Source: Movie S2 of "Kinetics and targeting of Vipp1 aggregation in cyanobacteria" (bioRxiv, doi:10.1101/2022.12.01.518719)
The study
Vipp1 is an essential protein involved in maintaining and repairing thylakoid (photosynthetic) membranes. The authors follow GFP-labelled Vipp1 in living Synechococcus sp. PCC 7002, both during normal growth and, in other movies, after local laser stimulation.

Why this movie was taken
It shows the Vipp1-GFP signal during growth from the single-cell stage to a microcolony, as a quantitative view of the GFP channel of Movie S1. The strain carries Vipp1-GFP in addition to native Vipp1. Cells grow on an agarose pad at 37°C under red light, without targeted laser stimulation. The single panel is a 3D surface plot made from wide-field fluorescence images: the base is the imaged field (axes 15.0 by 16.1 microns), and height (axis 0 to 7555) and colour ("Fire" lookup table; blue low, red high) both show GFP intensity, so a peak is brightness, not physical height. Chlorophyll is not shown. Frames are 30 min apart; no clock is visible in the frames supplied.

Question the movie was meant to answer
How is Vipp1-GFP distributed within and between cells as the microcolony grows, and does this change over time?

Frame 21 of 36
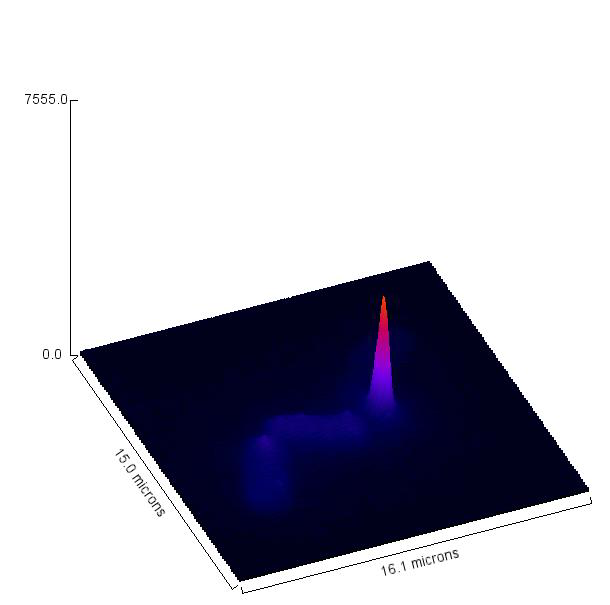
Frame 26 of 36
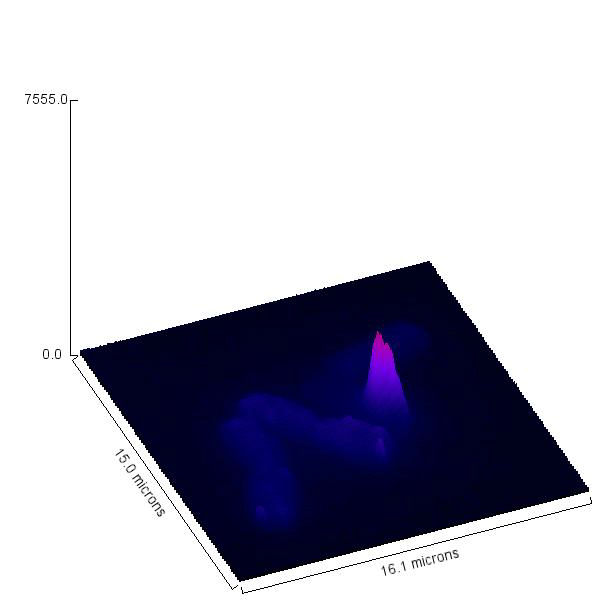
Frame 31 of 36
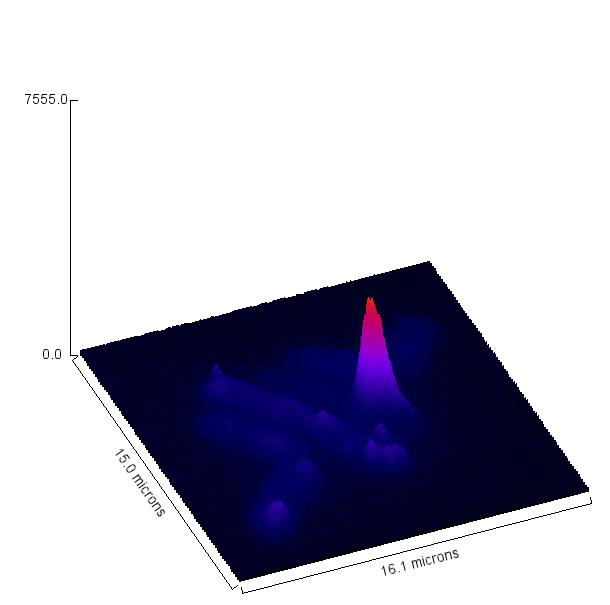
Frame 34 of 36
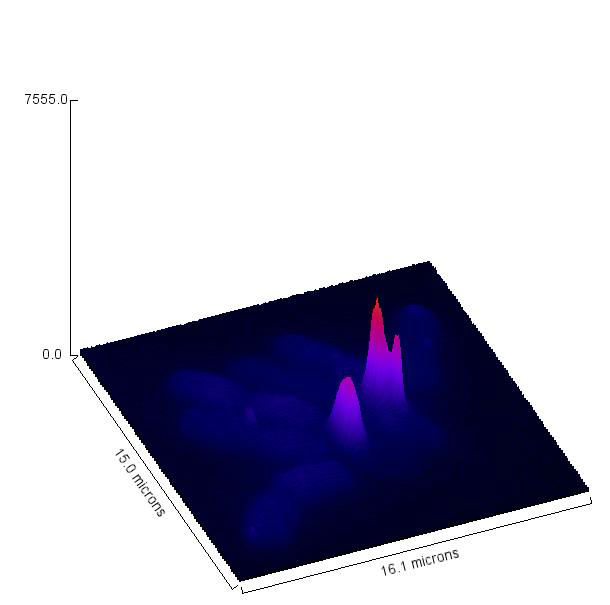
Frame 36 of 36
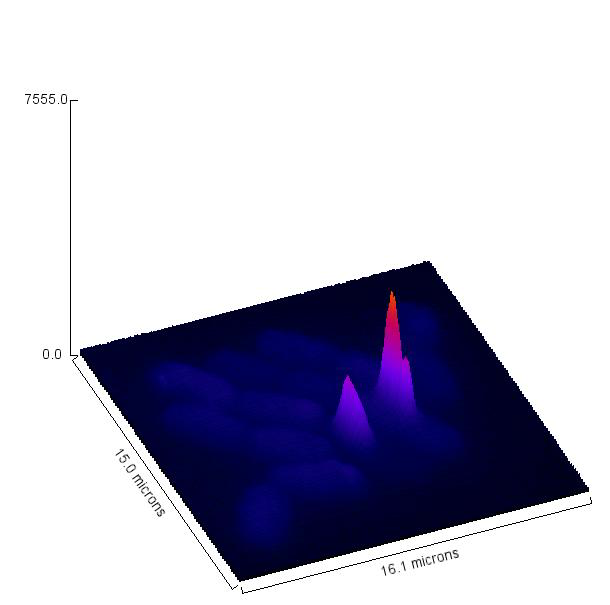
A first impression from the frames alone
The first accumulation may keep gaining Vipp1 while its peak gets lower. Frames: at frame 18 the peak is tall and narrow, with a base of about 1 micron. By frames 26 to 30 its base is nearly 2 microns wide, and at frame 30 the peak again approaches half the scale. Judged by eye, height and width together imply more total signal in the later accumulation than in the original spike, although the spike was taller. Inference: the holder cell may keep making Vipp1 that the accumulation captures, so it acts as a growing sink and not as a fixed deposit of the original pool. Defocus, or spread of protein hidden in depth at first, are the main alternatives.

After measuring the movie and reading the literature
One repair-protein clump seems to keep growing
In one cyanobacterial cell line, a bright clump of the membrane-repair protein Vipp1 first spread out and then, hours after it formed, seems to have gained about a third more protein; whether that protein was newly made was not tested, and a second clump watched for two hours did not grow.

Vipp1 guards photosynthetic membranes. In this Synechococcus microcolony one cell gathers almost all its Vipp1-GFP into a spot and divides, leaving one daughter with the clump and the other nearly empty, as the source reports. Does the clump then gain more protein? No pulse label, bleaching or z-stack exists here, so where any added protein comes from is untested, and the answer rests on one clump. Of two large aggregates in the movie, one gains; the other, watched for two hours, does not.

The surface plot hides the back of each peak, so I combined two renderings of the same images: the unclipped peak height from Movie S2 after calibration and the outline at a fixed brightness from Movie S1, whose contrast stays constant.

Two phases appear. From frame 18 to 24 the peak falls from about 5010 to 2270 and the outline grows from 109 to 146 pixels; the estimated total changes by 13-23%, within error, so this is mainly spreading. From 24 to 30 the peak recovers to about 3620 while the outline reaches 193 pixels; the total rises 30-38%, then stops rising. The reader is probably right that the later clump holds more, but the clear gain comes while the peak rises. Worst-case errors allow none, and one fit puts frame 18 as high as frame 30.

A fixed deposit that merely spreads or refocuses should have an outline near 120 pixels at frame 30, not 193. The neighbouring colony brightens only 7%, and no large early out-of-focus halo is seen.

Is the added protein new? The clump-free sister refills from 3 to 41 units between frames 20 and 30, so the lineage makes Vipp1-GFP, while the holder's far end does not rise (25 to 21 units after subtracting clump light, frames 24-31). That fits capture of new protein. But the far end was not emptier than its relatives at frames 24-26, and its later fall might pay for a sixth to over half of the gain. I therefore call the sink idea possible, not shown.

The laser movies last 42 minutes and show no steady growth. In Fig 1F another large clump shows no obvious enlargement by eye. The tagged gene has a foreign promoter. The paper shows the clump larger in Fig 1A but never plots its content. Growing inherited aggregates are known in E. coli, and new protein joining an existing cluster is known for Tsr. What remains is one possible Vipp1 example, testable by integrating the raw stacks and bleaching the clump.

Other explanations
R1. Fixed deposit spreading or elongating (filament type, paper Fig 1F). For: teardrop, tail, two lobes from frame 33; covers frames 18-24 alone; fits fall after 30. Against: taller and wider together in 24-30. About 0.2 as the whole story.
R2. Refocus, tilt or protein hidden in depth. For: wide field, no z-stack, apex fluctuates. Against: constant-total prediction and halo. About 0.15.
R3. Lamp, display or bleaching. Against: stable S1-S2 mapping, other colony up 7% only; bleaching would lower the total. Below 0.05.
R4. Transfer of the holder's existing free pool: real in frames 17-20 (clump 172 to 295 thousand from 17 to 18; sister 13 to 3 from 18 to 20) and may contribute a sixth to over half of the later gain. As the whole gain about 0.15; this pool may itself be recently made.
R5. Change in brightness per molecule through packing: not excluded, untested.

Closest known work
Nearest: PMC12802146 (E. coli aggregates and aging, 2025; passages opened): polar DnaK-marked aggregates enlarge linearly over generations in mother cells and are inherited asymmetrically. Same in kind; differs in protein (chaperone on misfolded proteins) and organism, with many lineages rather than one. Left as new: a possible instance for a Vipp1 clump, n = 1.
PMC4297356 (Bryan et al. 2014; passages opened): Vipp1-GFP puncta form in minutes under high light, most bright ones stable for 30 min or more. Same protein; in the passages read, nothing on growth across divisions.
PMC13351666 (IM30 condensates, 2026; passages opened): condensates in vitro that become less mobile, puncta under salt stress. Possible material basis; no growth over generations in the passages read.
PMC5957405 (Tsr, 2018; passages opened): new protein goes preferentially to an existing old-pole cluster, tested by bleaching. Same capture idea, different protein.
Searches returned no Vipp1 case; search is limited to titles and abstracts, and the Gutu/O'Shea 2018 paper cited by the source was not found there.

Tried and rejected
Direct totals by un-projecting S2: backs of spikes hidden. S2-only volume with circular level sets: 893 at frame 18, 475 at 24, 1384 at 30 (arbitrary, above 1275): supports the 24-30 rise but overstates it, and the 18-24 fall reflects the fixed cutoff. Depth extents of level sets too noisy. Summing S1 green: clipped. S3/S4 as repeats: S3 spot sum 17-25 thousand without steady growth; S4 first site 17.9 to 9.9 thousand, then the brightest spot moves to the second site. My first-draft claim that the holder's free pool is negligible: weakened by a check and withdrawn. My first-draft headline gain of 30-60% (a third to a half more protein): narrowed to 30-40% for frames 24-30.

